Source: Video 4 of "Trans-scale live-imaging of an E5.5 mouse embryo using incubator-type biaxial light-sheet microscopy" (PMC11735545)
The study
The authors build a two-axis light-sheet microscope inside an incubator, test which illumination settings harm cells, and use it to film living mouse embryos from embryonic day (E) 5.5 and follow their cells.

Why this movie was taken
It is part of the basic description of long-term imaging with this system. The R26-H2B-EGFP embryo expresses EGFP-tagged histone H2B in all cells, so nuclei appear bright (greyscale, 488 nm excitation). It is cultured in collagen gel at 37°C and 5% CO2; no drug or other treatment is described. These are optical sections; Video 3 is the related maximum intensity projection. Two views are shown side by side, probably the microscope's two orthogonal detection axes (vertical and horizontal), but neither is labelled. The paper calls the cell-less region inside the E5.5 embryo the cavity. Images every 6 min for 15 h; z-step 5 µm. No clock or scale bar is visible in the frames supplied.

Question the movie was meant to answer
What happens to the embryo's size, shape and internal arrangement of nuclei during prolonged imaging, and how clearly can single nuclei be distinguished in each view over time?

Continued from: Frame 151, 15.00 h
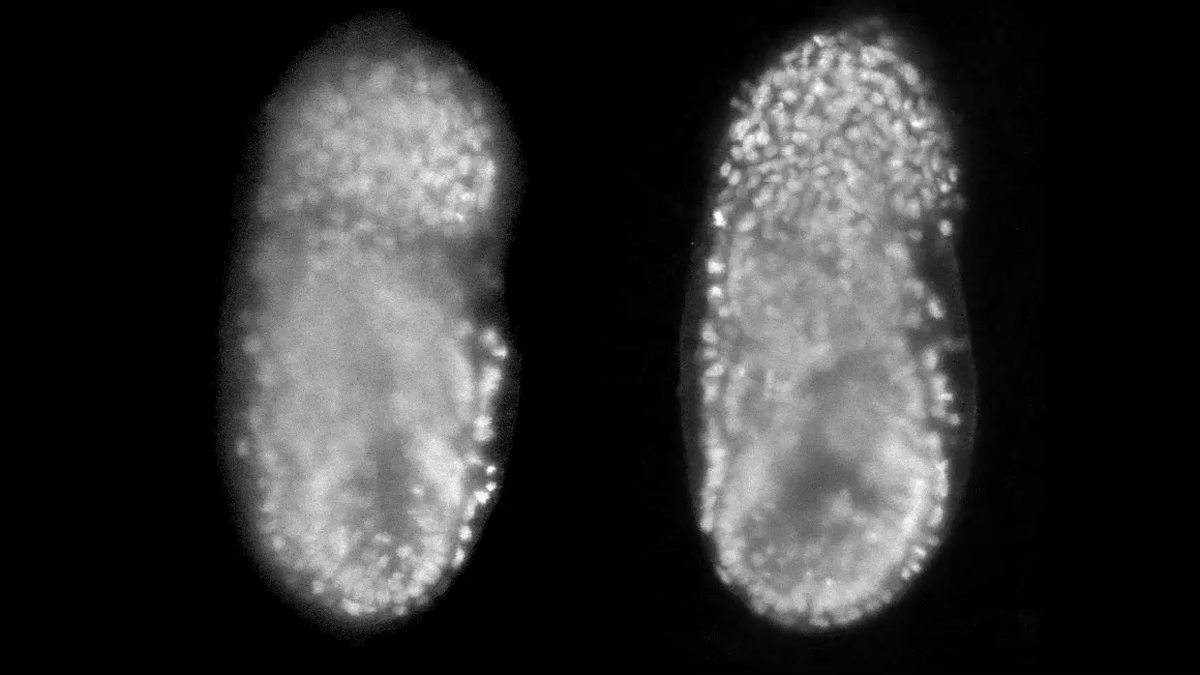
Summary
The egg cylinder is a set of nested tissues. The epiblast is an epithelium around a cavity, the extraembryonic ectoderm and ectoplacental cone sit proximal to it, and a single layer of visceral endoderm wraps the outside. H2B-EGFP reports nuclei and chromosomes, not cell identity.

At 0 h one rounded cavity filled the distal half. From 0.2 to about 2.5 h a crowded patch of elongated endoderm nuclei climbed one flank to the extraembryonic boundary, probably distal visceral endoderm migrating. Epiblast cells probably divided throughout: transient compact chromatin recurred at the cavity surface, most convincingly from 4.8 to 7.6 h, while interphase nuclei lay radially behind it. This fits the apical movement known in E5.5 epiblast (PMC3704669), although no single nucleus was followed through it. Ectoplacental cells divided nearly together at 2.2 to 2.5 h. Visceral endoderm mitoses were likely from about 3.8 h and clearest at 11.8 to 14.7 h.

By 15 h the embryo was larger and still layered. Section drift changed the views repeatedly, so some shape changes may not be biological.

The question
The movie answers it partly. Growth is clear: the sections become about a third longer, and the companion projection (Video 3), which drift of the section cannot alter, becomes about 27% longer and 50 to 70% wider distally, with the waist doubling. The waisted cylinder becomes stouter, and nuclei keep their layered order. The ectoplacental cone broadens by about a third in projection; its larger gain in the open-cavity section is partly a changed section.

Cavity remodelling is uncertain, since drift could mimic it. Visceral endoderm nuclei stay distinguishable in both views. The open-cavity view also resolves ectoplacental nuclei and, at 3.8 and 7.6 h, many epiblast nuclei; the other view is hazier. Deep nuclei blur in both by 15 h, probably because thicker tissue scatters more light. The authors' high-power embryo (Video 6) lost its open cavity and filled it with bright fragments within about 2.5 h; nothing comparable happens here. Without an unimaged control, harmlessness is still untested.

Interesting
1. A patch of endoderm moves up one flank early on. The authors' tracks of the same embryo (Videos 7 to 9) label distal visceral endoderm there, so confidence in migration is moderate to high. A Cer1 or Hex reporter would confirm identity and show whether the cells stop at the boundary.

2. Visceral endoderm cells round up at their outward apical surface and divide within the sheet. Plates standing across the layer split into two bodies along it at 12.1, 13.4, 14.0 and 14.6 h. Confidence is high for these cases and moderate as a rule, since only divisions lying in the section are seen. Membrane labels with 3D tracking would measure it.

3. The extraembryonic ectoderm may hold its own cavity. A dim slit as dark as the epiblast lumen, but separate from it, shows in one view at about 3 to 3.8 h; a faint link in the other view at 11.4 to 12.5 h closes again. Confidence is low. Drift-corrected volumes with an apical marker such as podocalyxin would show whether separate lumens form and join.

